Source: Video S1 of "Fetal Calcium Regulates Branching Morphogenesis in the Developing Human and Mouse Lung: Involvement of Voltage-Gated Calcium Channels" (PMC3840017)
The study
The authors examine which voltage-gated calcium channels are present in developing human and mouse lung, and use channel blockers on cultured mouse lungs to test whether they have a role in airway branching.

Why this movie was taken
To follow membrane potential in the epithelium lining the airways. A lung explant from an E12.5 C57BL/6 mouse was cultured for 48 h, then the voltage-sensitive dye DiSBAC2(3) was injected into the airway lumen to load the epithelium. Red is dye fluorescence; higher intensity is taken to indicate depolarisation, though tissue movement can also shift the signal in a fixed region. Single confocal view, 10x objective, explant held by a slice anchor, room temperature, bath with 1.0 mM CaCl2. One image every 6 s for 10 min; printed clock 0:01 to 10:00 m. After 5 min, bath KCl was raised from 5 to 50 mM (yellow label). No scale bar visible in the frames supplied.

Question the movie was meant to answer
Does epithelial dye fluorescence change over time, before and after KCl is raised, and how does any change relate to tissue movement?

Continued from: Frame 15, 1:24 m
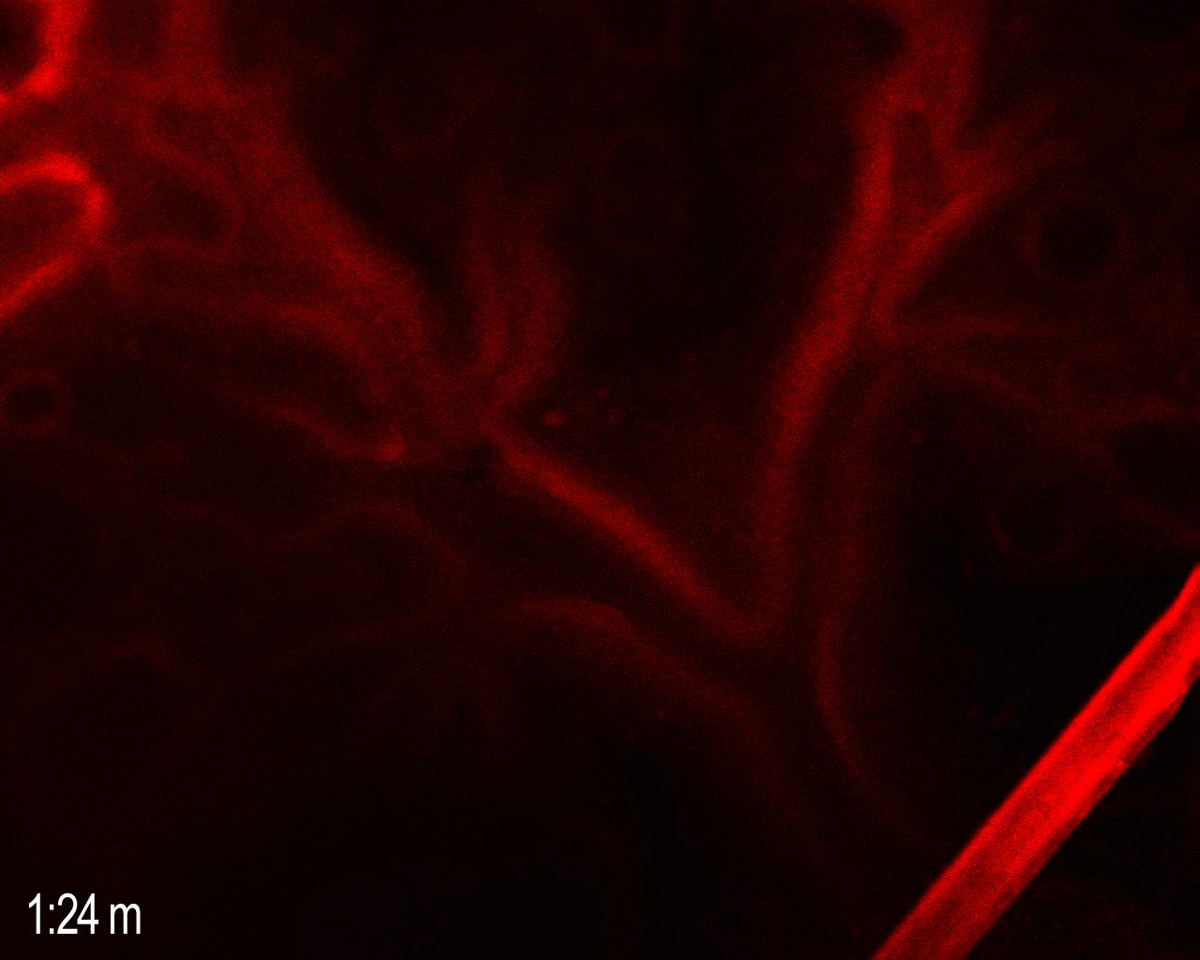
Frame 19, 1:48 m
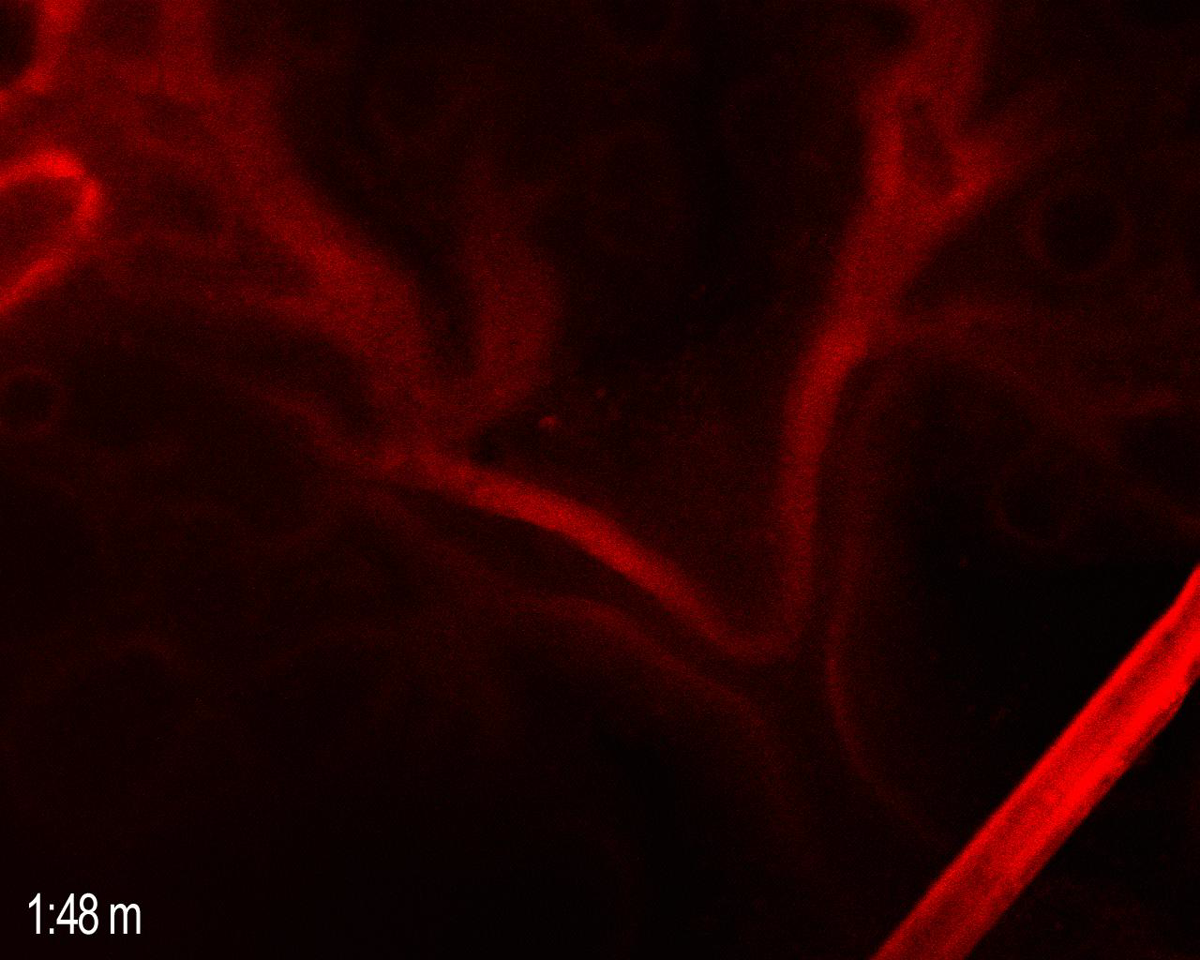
The airway muscle probably fires a fourth spontaneous contraction, and this one again appears to start in the trunk. The tubes stay open through 1:36. By 1:42 the airway around the fork has narrowed and the fork's tip is pulled toward the anchor, while the left branch beside the central mesenchyme and the right-hand branch point still have lumens. Both close by 1:48. This repeats the 0:36 order and strengthens the case for outward spread, though one 6 s step cannot measure a wave. Fluid expelled from the trunk should distend branches, not shut them, so their closure probably reflects their own muscle, although traction from the trunk could contribute. Intervals of about 30, 36 and 36 s support a regular pacemaker.

The epithelium bordering the central mesenchyme brightens as it thickens at 1:42, before the branches close, while the bright airway loop at the left edge changes little. DiSBAC2(3) signal thus follows local deformation; accompanying local depolarisation remains possible.

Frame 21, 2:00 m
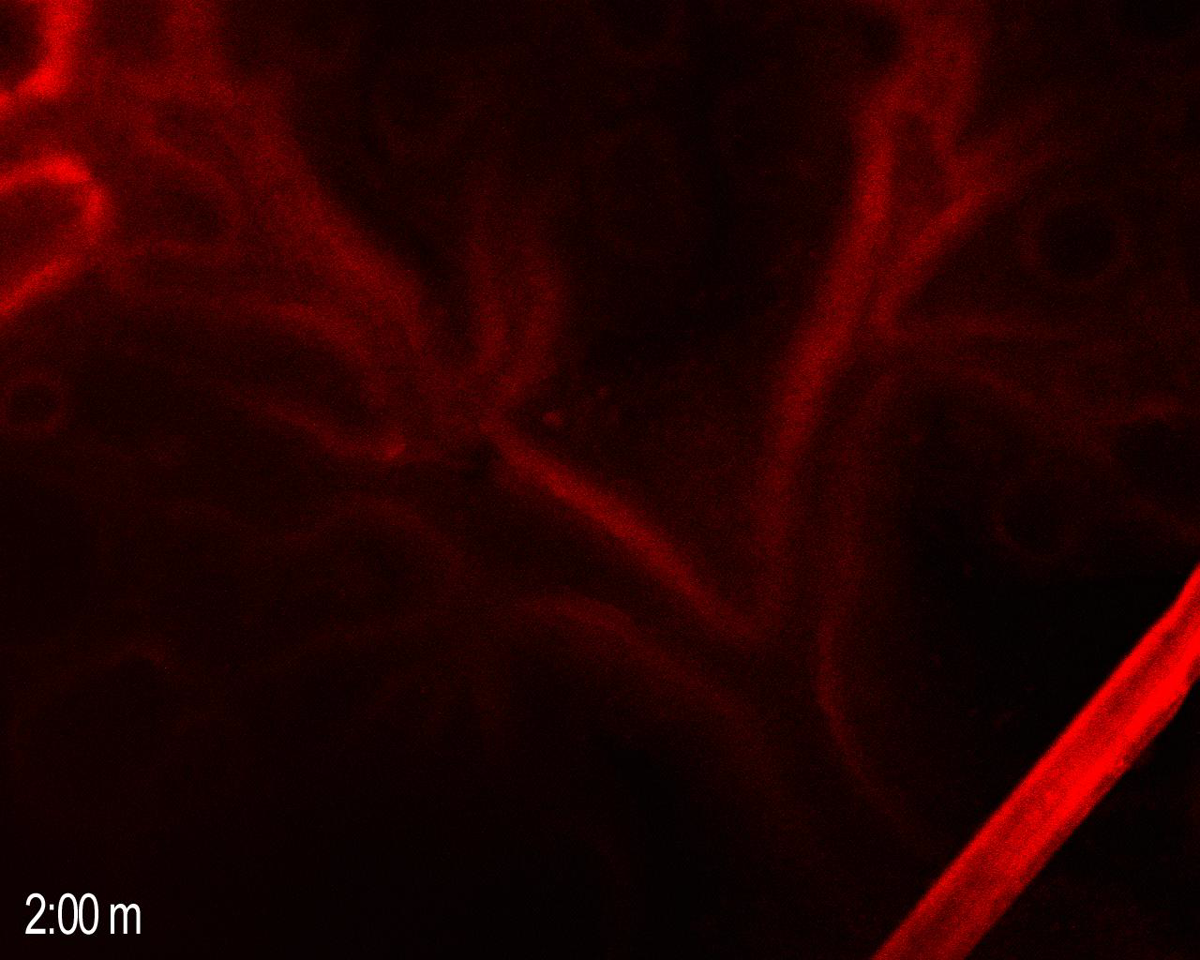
The airway muscle is probably relaxing from the fourth contraction, again from the trunk outward. By 1:54 the main airway below the central mesenchyme has widened and the fork's tip is recoiling from the anchor, but the left branch beside that mesenchyme and the right-hand branch point are still largely closed. Their walls part by 2:00. The trunk thus led by about one 6 s step in both closing and reopening, so each segment stayed contracted for a similar 12 s or so. That suits a contraction passing along the muscle, although fluid returning through the trunk could still help push the branches open.

The epithelium bordering the central mesenchyme thins and dims, whereas epithelium at the upper left edge becomes brighter. Opposite DiSBAC2(3) changes within one relaxation argue against tissue-wide repolarisation; walls shifting through the focal plane are the likelier cause, though local voltage differences remain possible. The left bud shrinks by about 14% in radius over these 12 s, while its wall thickens and brightens, so it is probably emptying back into the reopening tubes.

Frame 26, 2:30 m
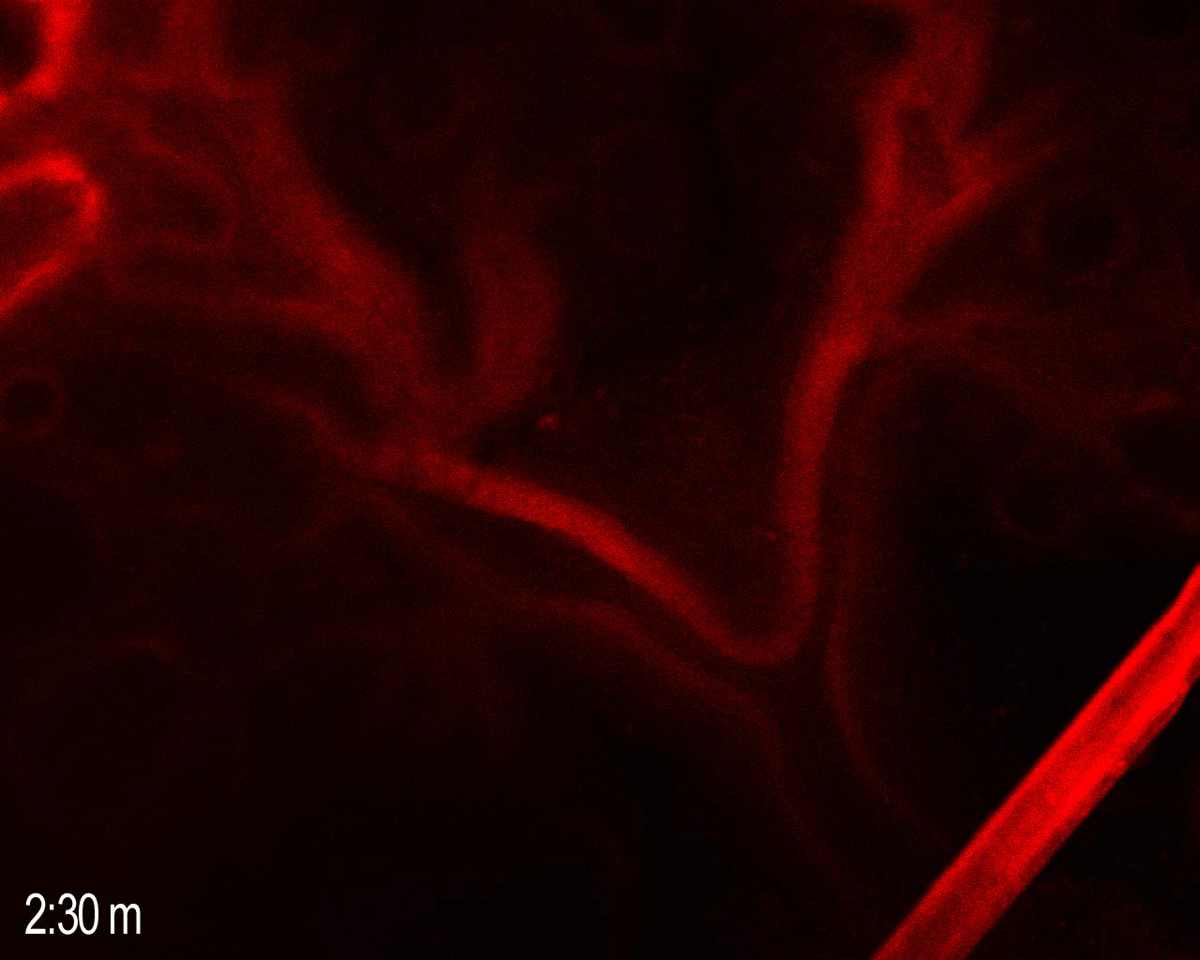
The airway fires a fifth spontaneous contraction, still in 5 mM KCl, after its longest rest so far. The tubes stay open through 2:24, then the trunk narrows, the fork's tip is pulled toward the anchor and branches on both sides close, all within one 6 s step. As at 1:12, any outward spread was too fast to resolve here. Branch closures are now spaced about 30, 36, 36 and 42 s apart, so my "regular pacemaker" at 1:48 was too strong: the rhythm may be slowing, or only jittering within sampling error.

The epithelium bordering the central mesenchyme is thin and fairly straight at rest, probably held stretched by luminal fluid. On contraction it thickens, bows and brightens, while the bright loop at the left edge changes little. Without a visible DiSBAC2(3) rise beforehand, crowding of dye-loaded cells remains the likelier cause, though rapid local depolarisation cannot be excluded. The left bud again swells by about a quarter in radius as its wall thins and dims, so distal distension accompanies this contraction too.

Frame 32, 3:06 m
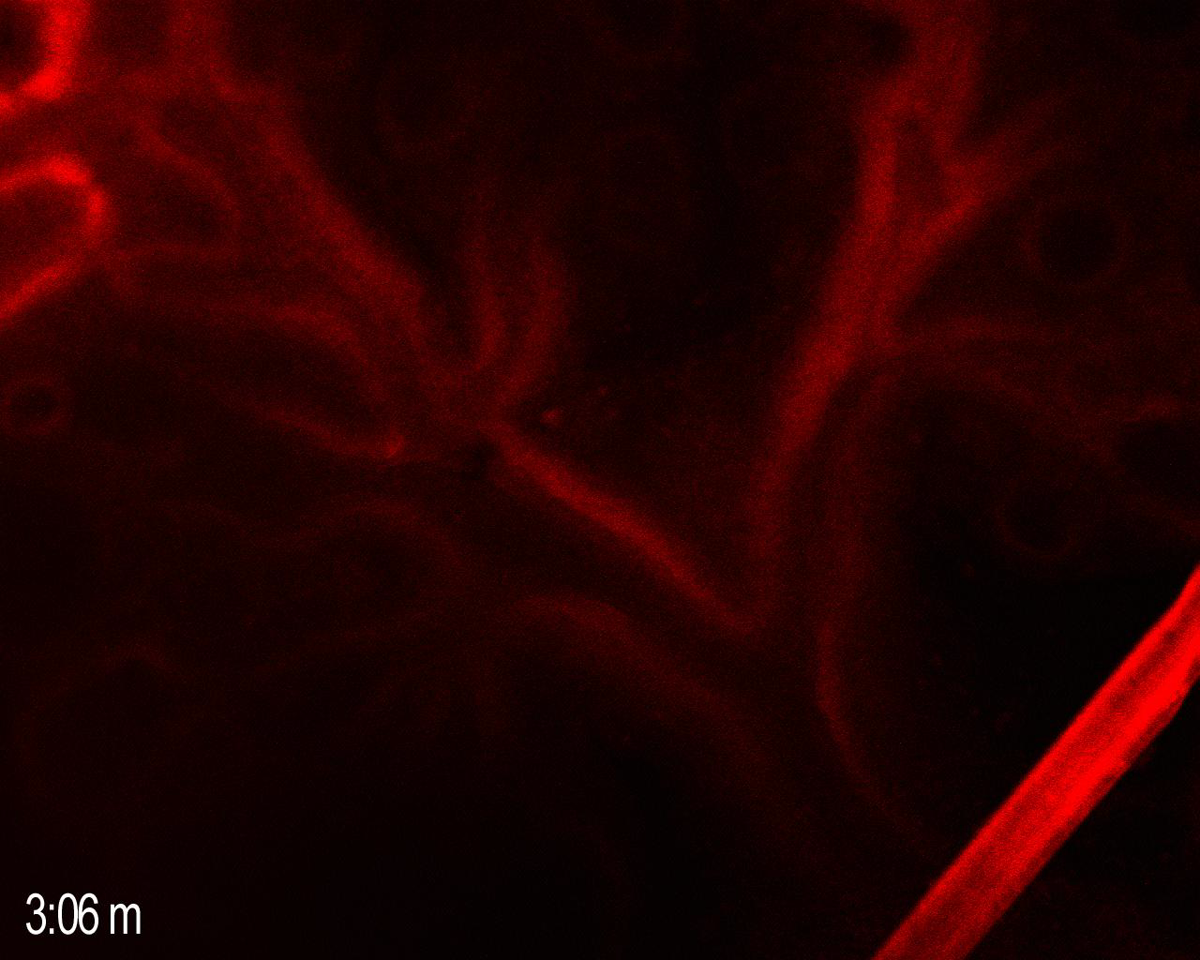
The two sides of the airway tree contract out of step, still in 5 mM KCl. The trunk relaxes first after the fifth contraction, and by 2:42 the left branch beside the central mesenchyme has begun to reopen. At 2:48 that branch shuts again, only about 18 s after its last closure, while the right-hand branch point opens further. The right side then narrows at 2:54 and is only partly reopened by 3:06, when the left lumens are clear. The fork's tip is not pulled toward the anchor this time, so my trunk-first pattern and 30 to 42 s rhythm do not hold for every event. More than one muscle site can probably trigger contraction; fluid squeezed from the left may have helped open the right.

At 2:48 the trunk epithelium bordering the left of the central mesenchyme thickens and brightens while its right-hand continuation thins and dims. These opposite DiSBAC2(3) changes again favour local deformation over tissue-wide depolarisation, though regional voltage differences remain possible.

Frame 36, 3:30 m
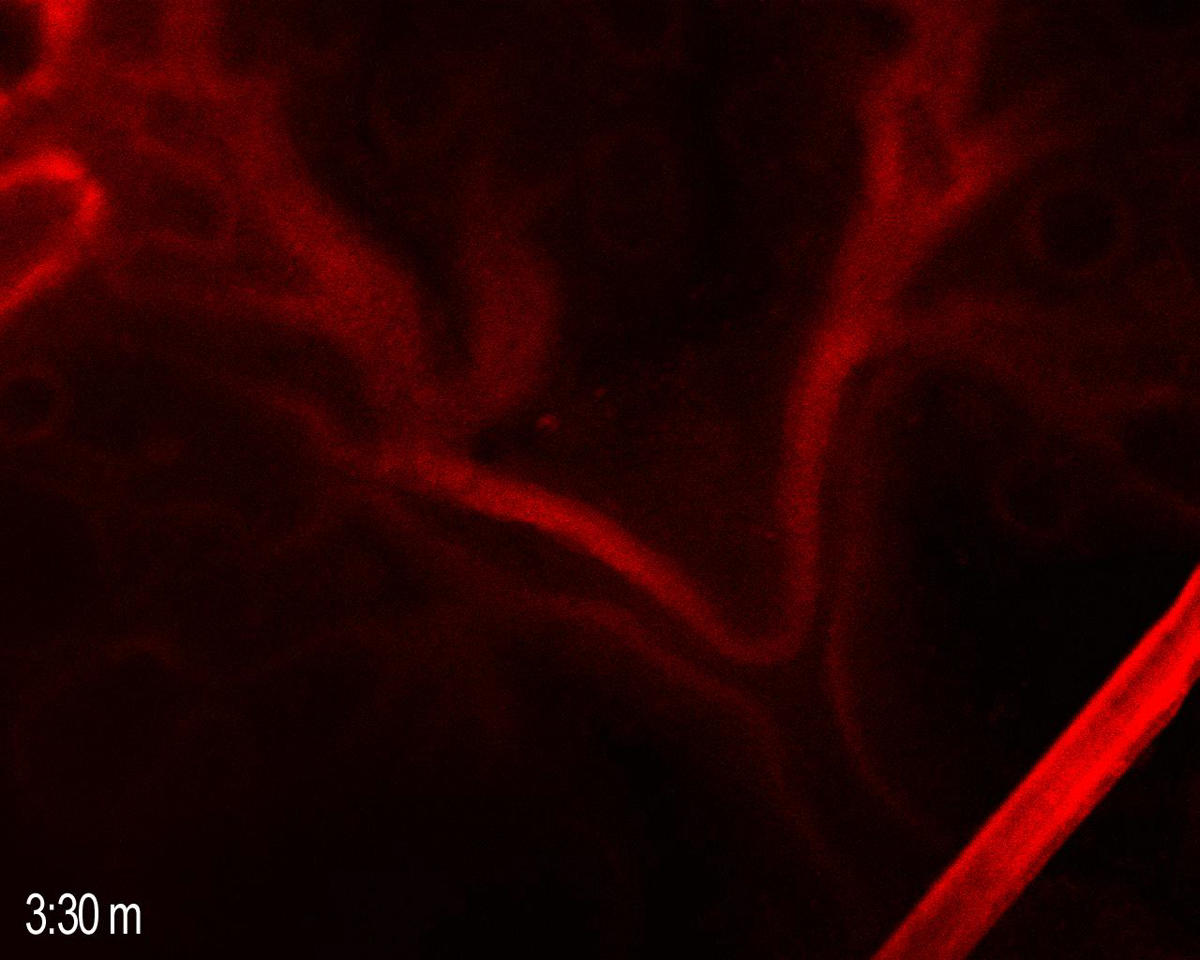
The airways contract together again at 3:30, still in 5 mM KCl, so the two sides have regained synchrony after falling out of step. From 3:06 to 3:24 the tree rests and the right-hand branch point finishes reopening. Within the next 6 s the trunk narrows, the fork's tip is pulled toward the anchor, the left branches close and the right-hand walls meet below their fork. Any outward spread was too fast to resolve.

This comes 60 s after the last whole-tree contraction, but only about 42 s after the left side's extra closure and 36 s after the right side's narrowing. The extra event may therefore have reset the muscle's pacemaker, perhaps through a recovery period while calcium stores refill; one instance cannot establish that.

The trunk epithelium thickens, bows and brightens, whereas the upper left wall dims. DiSBAC2(3) shows no clear rise during the rest, so deformation remains the likelier explanation, although rapid local depolarisation cannot be excluded.

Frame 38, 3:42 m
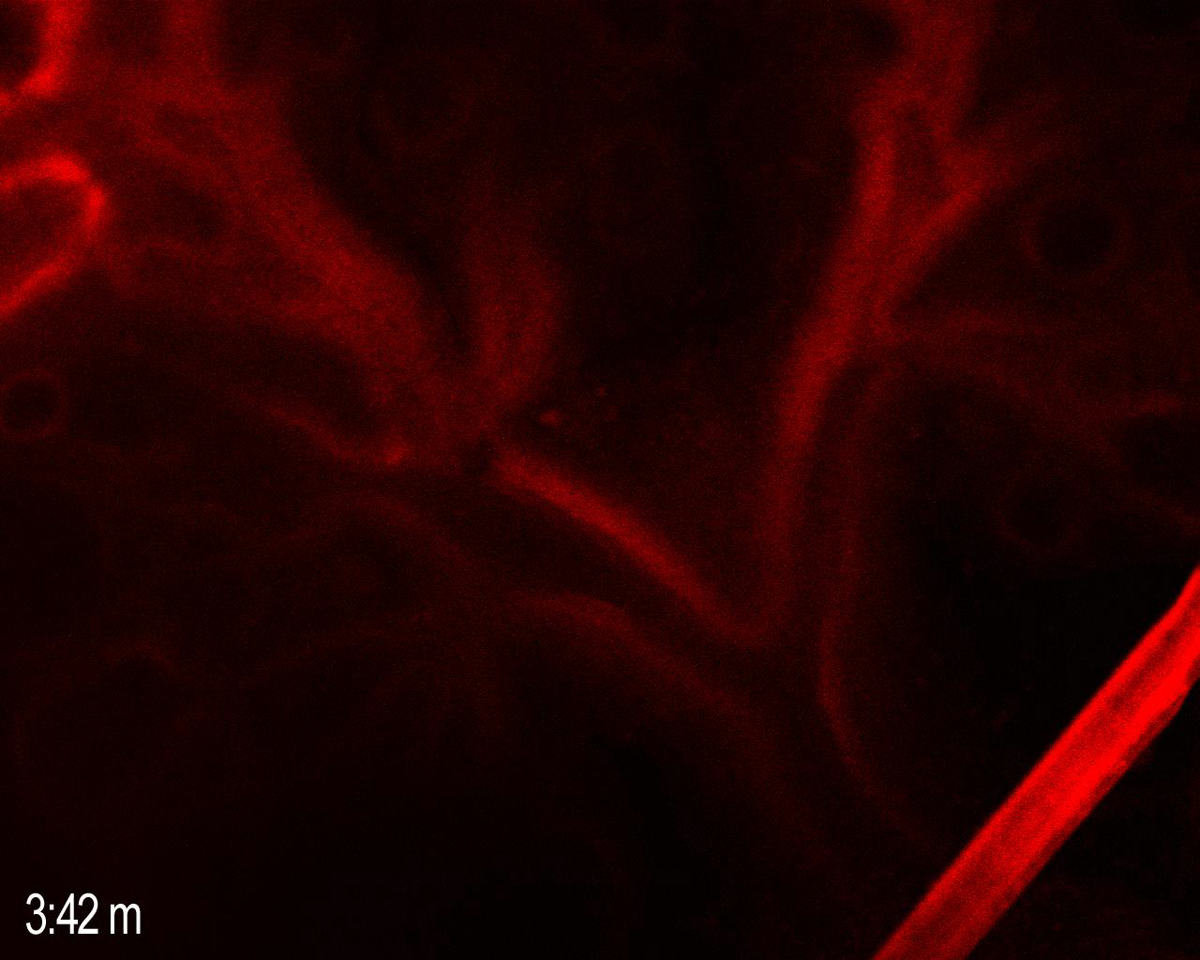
The airway muscle is probably relaxing after the whole-tree contraction, again from the trunk outward. By 3:36 the fork's tip has begun to recoil from the anchor and the trunk lumen on its left is wider, while the left branch beside the central mesenchyme and the right-hand branch point remain shut. By 3:42 faint slits part their walls, and the lower left airway opens where it joins the trunk. Trunk-first reopening has therefore returned with synchrony, even though closure showed no resolvable order. A small lead in trunk activation could explain this, but so could longer-lasting contraction in the branches or fluid refilling the trunk first; 6 s sampling cannot separate them.

The epithelium at the fork's tip and lower right limb thins and dims, whereas the left limb narrows but stays comparatively bright. This uneven DiSBAC2(3) change again fits local stretching and shifting focus better than uniform repolarisation, though regional voltage differences remain possible. The left bud stays fully swollen at 3:36 while the branches are shut, and begins to shrink at 3:42 as they part, consistent with trapped fluid being released.

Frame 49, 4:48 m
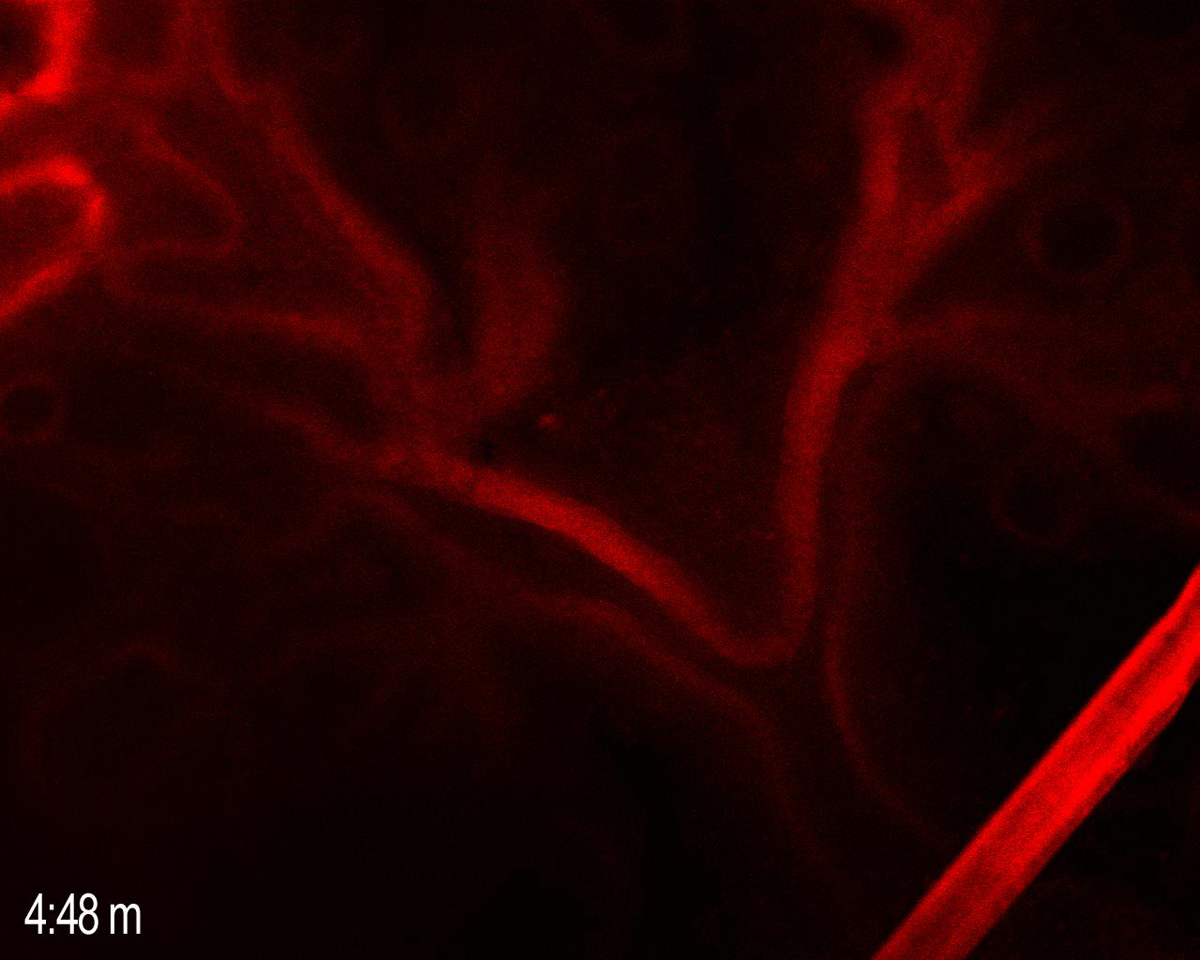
The airway tree runs through two more spontaneous contractions in 5 mM KCl. It finishes relaxing by 4:06, contracts by 4:12, reopens through 4:24 and 4:36, and is contracted again at 4:48. Spacings of about 42 and 36 s show the muscle's roughly periodic activity continues, without clear slowing.

The contractions are changing, however. The trunk is still tightly narrowed at 4:18, whereas after 0:36 it had recoiled halfway within 6 s, and the resting lumen at the right-hand branch point is now about 30% narrower than at 1:06. Muscle tone may be building as calcium clears more slowly, though a small focal drift could contribute. The large upper left branch is dropping out: it closes only partly at 4:12, then widens steadily and is wide open at 4:48, when the trunk, the branch beside the central mesenchyme and the right-hand airway are shut. Its muscle is probably not being recruited, while displaced fluid stretches it.

The trunk epithelium brightens and thickens at 4:12 and 4:48, and thins and dims between them. In the comparable relaxed states at 4:06 and 4:36 its DiSBAC2(3) signal is similar, so no sustained baseline depolarisation is evident; brief changes during contraction remain possible.

